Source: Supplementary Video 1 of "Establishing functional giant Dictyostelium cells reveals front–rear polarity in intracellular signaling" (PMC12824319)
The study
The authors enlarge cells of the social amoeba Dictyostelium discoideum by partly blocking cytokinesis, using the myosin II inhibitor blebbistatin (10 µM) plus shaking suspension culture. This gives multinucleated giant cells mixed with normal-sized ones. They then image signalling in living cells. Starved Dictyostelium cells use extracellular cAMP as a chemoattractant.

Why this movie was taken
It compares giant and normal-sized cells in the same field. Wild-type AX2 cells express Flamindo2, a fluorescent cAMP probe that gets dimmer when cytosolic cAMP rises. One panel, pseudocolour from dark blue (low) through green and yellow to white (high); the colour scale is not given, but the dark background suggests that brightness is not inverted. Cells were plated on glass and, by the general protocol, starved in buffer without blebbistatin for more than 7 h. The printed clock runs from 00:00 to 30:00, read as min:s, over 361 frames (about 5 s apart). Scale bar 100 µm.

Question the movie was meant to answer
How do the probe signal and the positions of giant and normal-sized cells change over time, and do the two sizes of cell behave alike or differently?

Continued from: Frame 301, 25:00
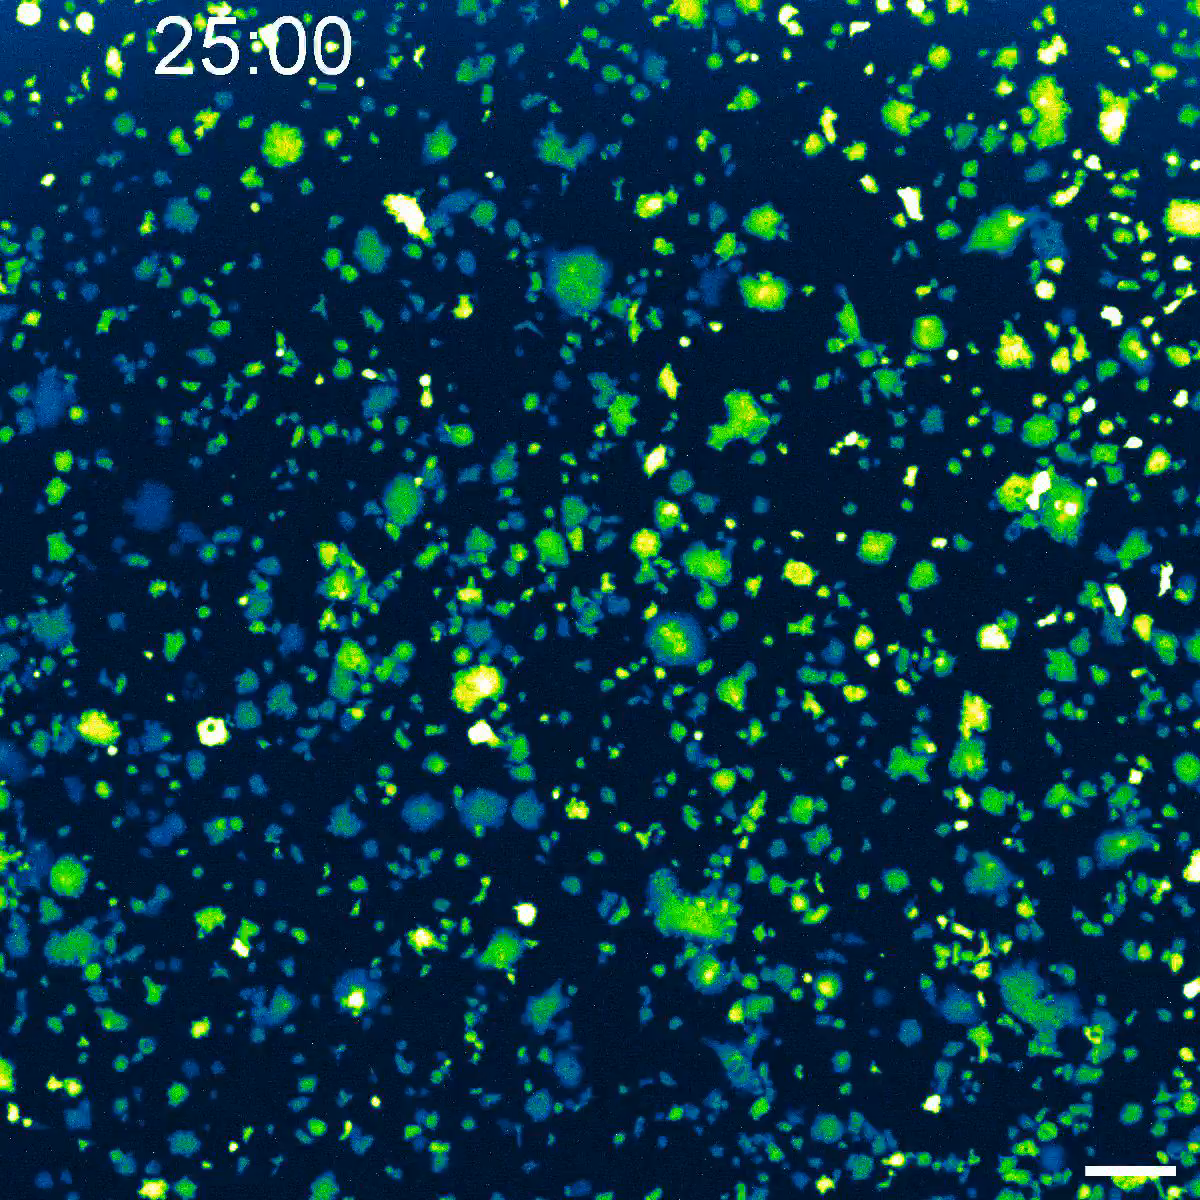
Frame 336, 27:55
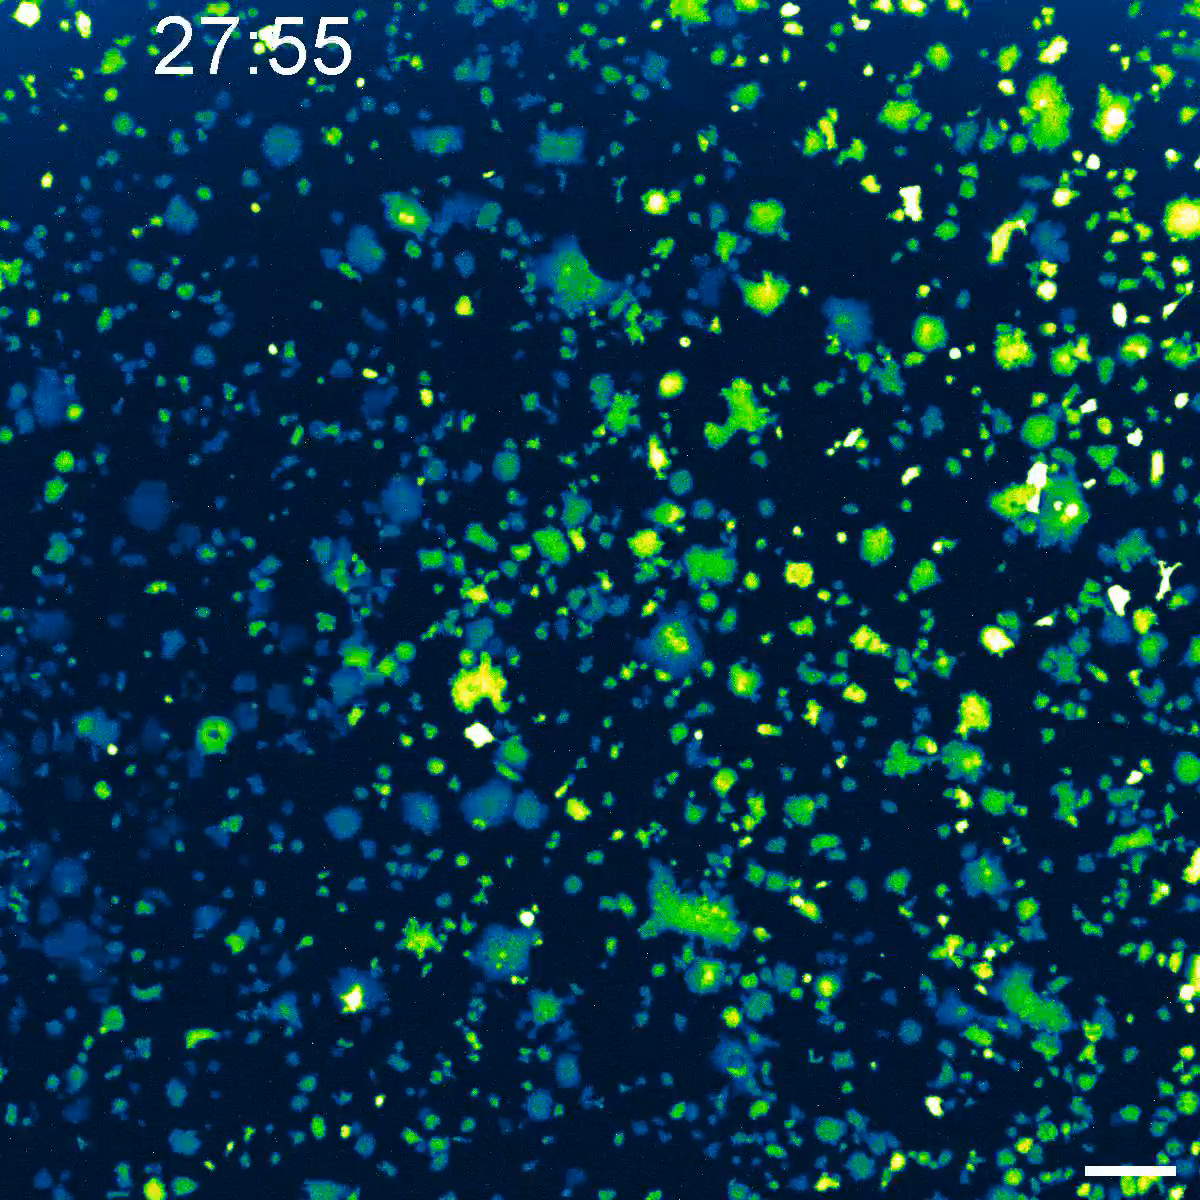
A fourth cAMP wave has entered from the same side, recruiting giants and normal-sized cells there together. Three giants near the entry margin lose Flamindo2 signal between 26:55 and 27:25, as does one farther inward along the upper edge, so the front again looks slanted or curved. The ring-shaped giant stays bright until 27:25 and dims by 27:55 without losing its ring, favouring cAMP over flattening. It dimmed by 09:20 and 18:30 in the previous two waves, so it responds roughly every nine minutes, suggesting a repeating source beyond the field and timely resensitisation of a large cell. Mid-field giants, including the touching pair, remain bright ahead of the front.

Remodelling continues there. The disc-shaped giant, which drew in as each of the last two waves passed and has respread since, starts withdrawing its rim on one side at about 27:25, while the cells around it are still bright. This contraction begins ahead of the front, which weakens the case for a cAMP trigger. A far-side spindle respreads into a broad, faint body by about 26:55 while its neighbours hold their signal; it is probably the giant that contracted around 23:00, strengthening the thin-spreading explanation. Another giant narrows into a bright spindle. Neither size of cell shows streams or sustained migration.

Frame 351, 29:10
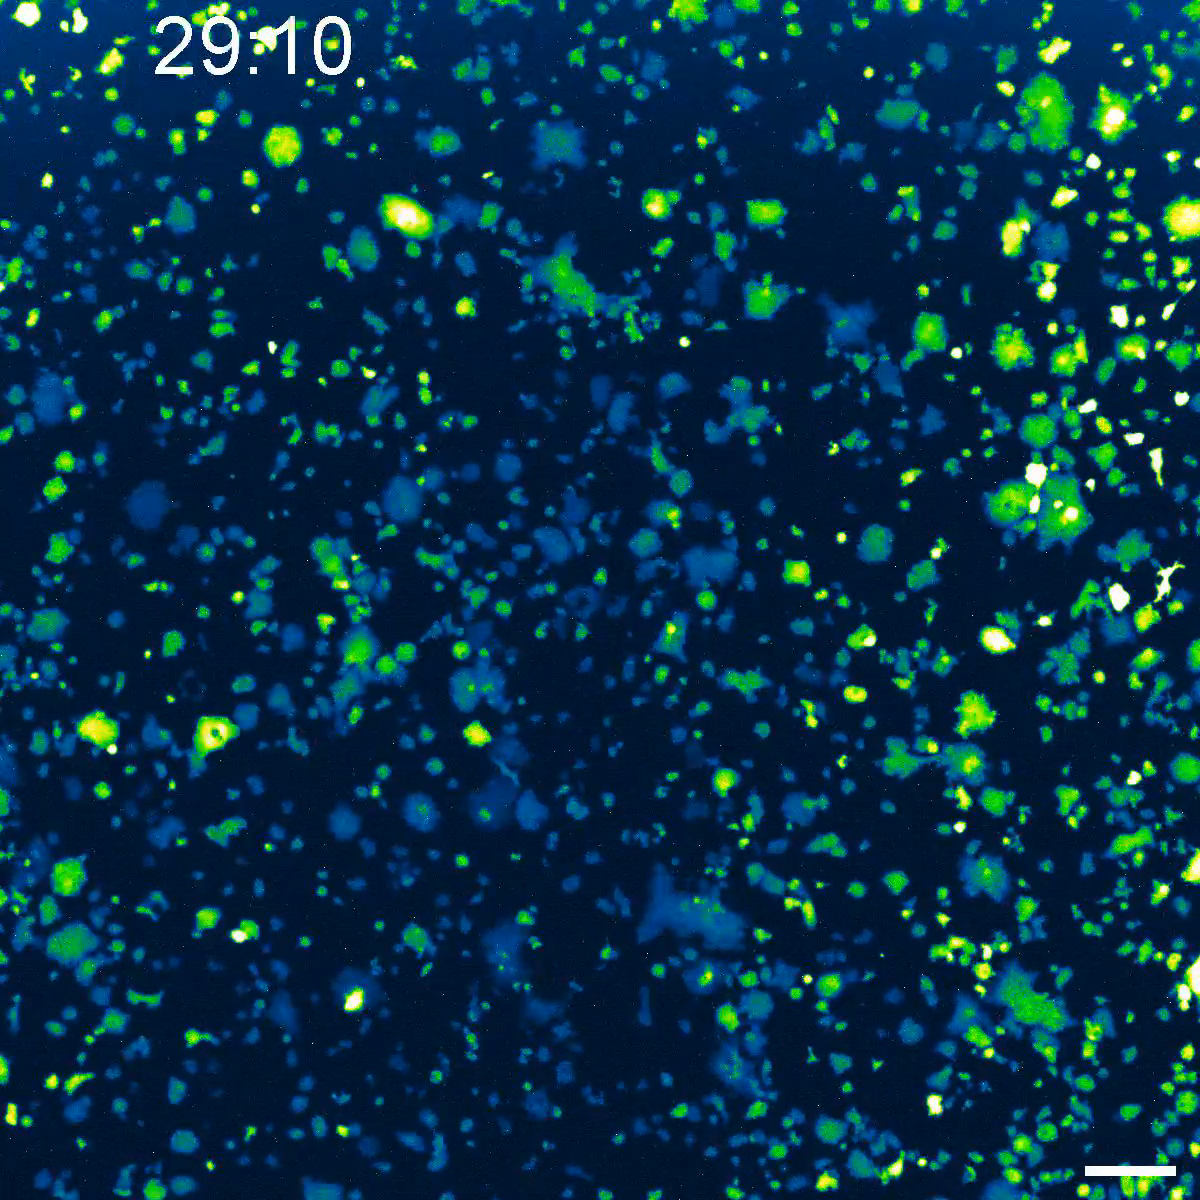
The fourth cAMP wave is crossing mid-field, again recruiting giants and normal-sized cells together. A lobed giant loses most of its Flamindo2 signal between 27:55 and 28:20, and one roughly 250 µm farther along follows between about 28:45 and 29:00, giving about 400 µm/min, as before. The touching pair, which has looked like one long body since the third wave, dims first at the end facing the source by 28:45, then along its length to the far end by 29:05–29:10. The dimming crosses about 100 µm in 20–25 s, close to the 15 s or so that the extracellular front needs to pass. A signal relayed through the cytoplasm is therefore not required; each part could simply respond as cAMP reaches it. Far-side cells remain mostly bright ahead of the front.

Another giant withdraws its thin rim between 28:30 and 29:00 yet becomes dimmer overall. Contraction alone should concentrate the probe, so cAMP has probably risen as well.

Behind the front, several entry-side giants recover by 28:45 and the ring-shaped giant by 29:00, about 75 s after dimming and alongside small cells. It also becomes angular as its ring narrows, so shape may add to its brightness. Net migration stays slight.

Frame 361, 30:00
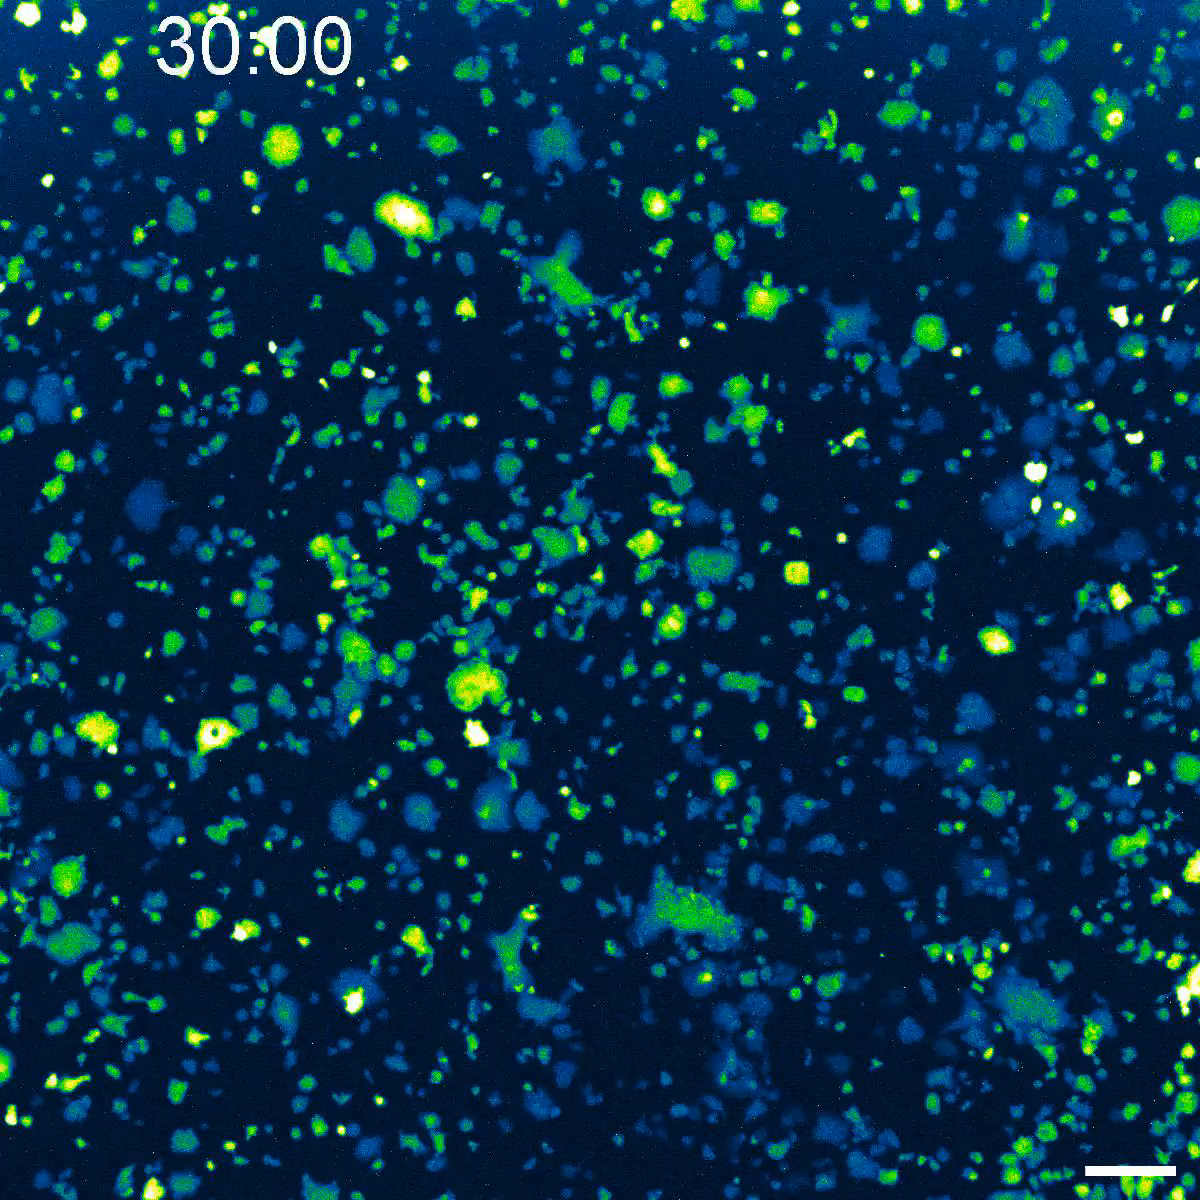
The fourth cAMP wave reaches the far side, where giants and normal-sized cells again respond together. A star-shaped giant loses most of its Flamindo2 signal by about 29:25–29:35. The nearer of the two adjacent giants follows by 29:35 and its partner by 29:45, about nine minutes after their previous responses and in the same order. Both keep their broad outlines, so cAMP explains this better than spreading. Very bright compact cells touching them stay bright, but they saturate the display, and several nearer the margin dim by 30:00, so brightness alone doesn't mark unresponsive cells. A rounded giant that still looks bright among faint neighbours has also lost part of its signal, as in each earlier wave.

Mid-field, a large notched giant brightens strongly between 29:25 and 29:45, and the touching pair, still one long body, starts to recover by 29:50, within a minute of dimming, as small neighbours recover too. One broad giant narrows as it brightens, so contraction probably adds to cAMP clearance.

Across four waves, most giants keep pace with normal-sized cells in signalling. Neither size streams or migrates persistently. Cells up to about 45 µm take only a micrometre-scale step toward the source as fronts pass, and the largest giants are too few and too changeable in shape to show whether they share it, so the movie cannot properly compare their chemotaxis.

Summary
Starved Dictyostelium cells relay cAMP. In earlier work, cAMP binding to cAR1 activates adenylyl cyclase; cells secrete the new cAMP, excite their neighbours, then adapt while phosphodiesterase clears it. Here Flamindo2 dimming shows four waves crossing a mixed population in the same direction. The first is under way at 00:00; the others enter at about 08:25–08:50, 17:40–18:00 and 26:55–27:25. The regular spacing of about 9.3 minutes suggests a repeating source beyond the field. Fronts travel at about 410 µm/min, and giants and the normal-sized cells around them dim as each arrives, then recover after roughly 60–90 s, presumably through adaptation and cAMP clearance. Between waves (about 03:40–08:20, 14:40–17:40 and 22:25–26:50) most cells keep their signal, presumably while resensitising or waiting. Giants spread and contract throughout, often independently of their neighbours. Their brightness therefore reflects shape as well as cAMP. No streams or mounds form by 30:00.

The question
For signalling, the answer is yes: giants behave like normal-sized cells. In the second and third waves, about 60–70% of measurable cells in every size class, from under 18 µm to over 45 µm, show a clear dip. Size classes dim within about 6 s of one another relative to the front, and stay dim for similar times (medians 75–95 s at half depth). The ring-shaped giant (about 09:20, 18:30, 27:55) and the adjacent far-side pair (11:15, 20:25–20:35, 29:35–29:45) repeat this wave after wave. The display is not linear and saturates in the brightest cells, so response depths cannot be compared closely. For position, both sizes stay near their starting sites. Averaged over many cells, those up to about 45 µm step about 1 µm toward the source as a front passes and show no net drift between waves. The largest giants are too few and too changeable in shape to show whether they do the same, so equal chemotaxis is not shown.

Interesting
First, a body about 100 µm long dims from its source-facing end to its far end within 20–25 s (28:40–29:05). It is the same mass that looked like two touching giants from 12:35 to 20:45, so whether it is one cell is uncertain. The sweep takes little longer than the outside front needs to pass, so an internal relay is not required. Another movie from this study shows the signal crossing one isolated giant end to end, so a sweep within one cytoplasm is possible. A membrane marker with faster imaging would separate these.

Second, giants that look unresponsive mostly are not. Two rounded giants that stay bright among faint neighbours still lose part of their signal in all four waves. A shallower cAMP rise, or simply a thick, probe-rich body, could explain this; a ratiometric reference dye would tell them apart.

Third, one giant spreads into a thin disc between waves and draws in three times, close to the passage of the second and third waves (about 10:00 and 19:00) but some 50 s before its neighbours dim in the fourth (27:25). Another giant collapses with no wave present (13:40–14:20). Contraction is clear, but a cAMP trigger is uncertain. Myosin II and F-actin markers, with a volume dye to correct Flamindo2 for thickness, could test it, and residual blebbistatin effects should be checked.

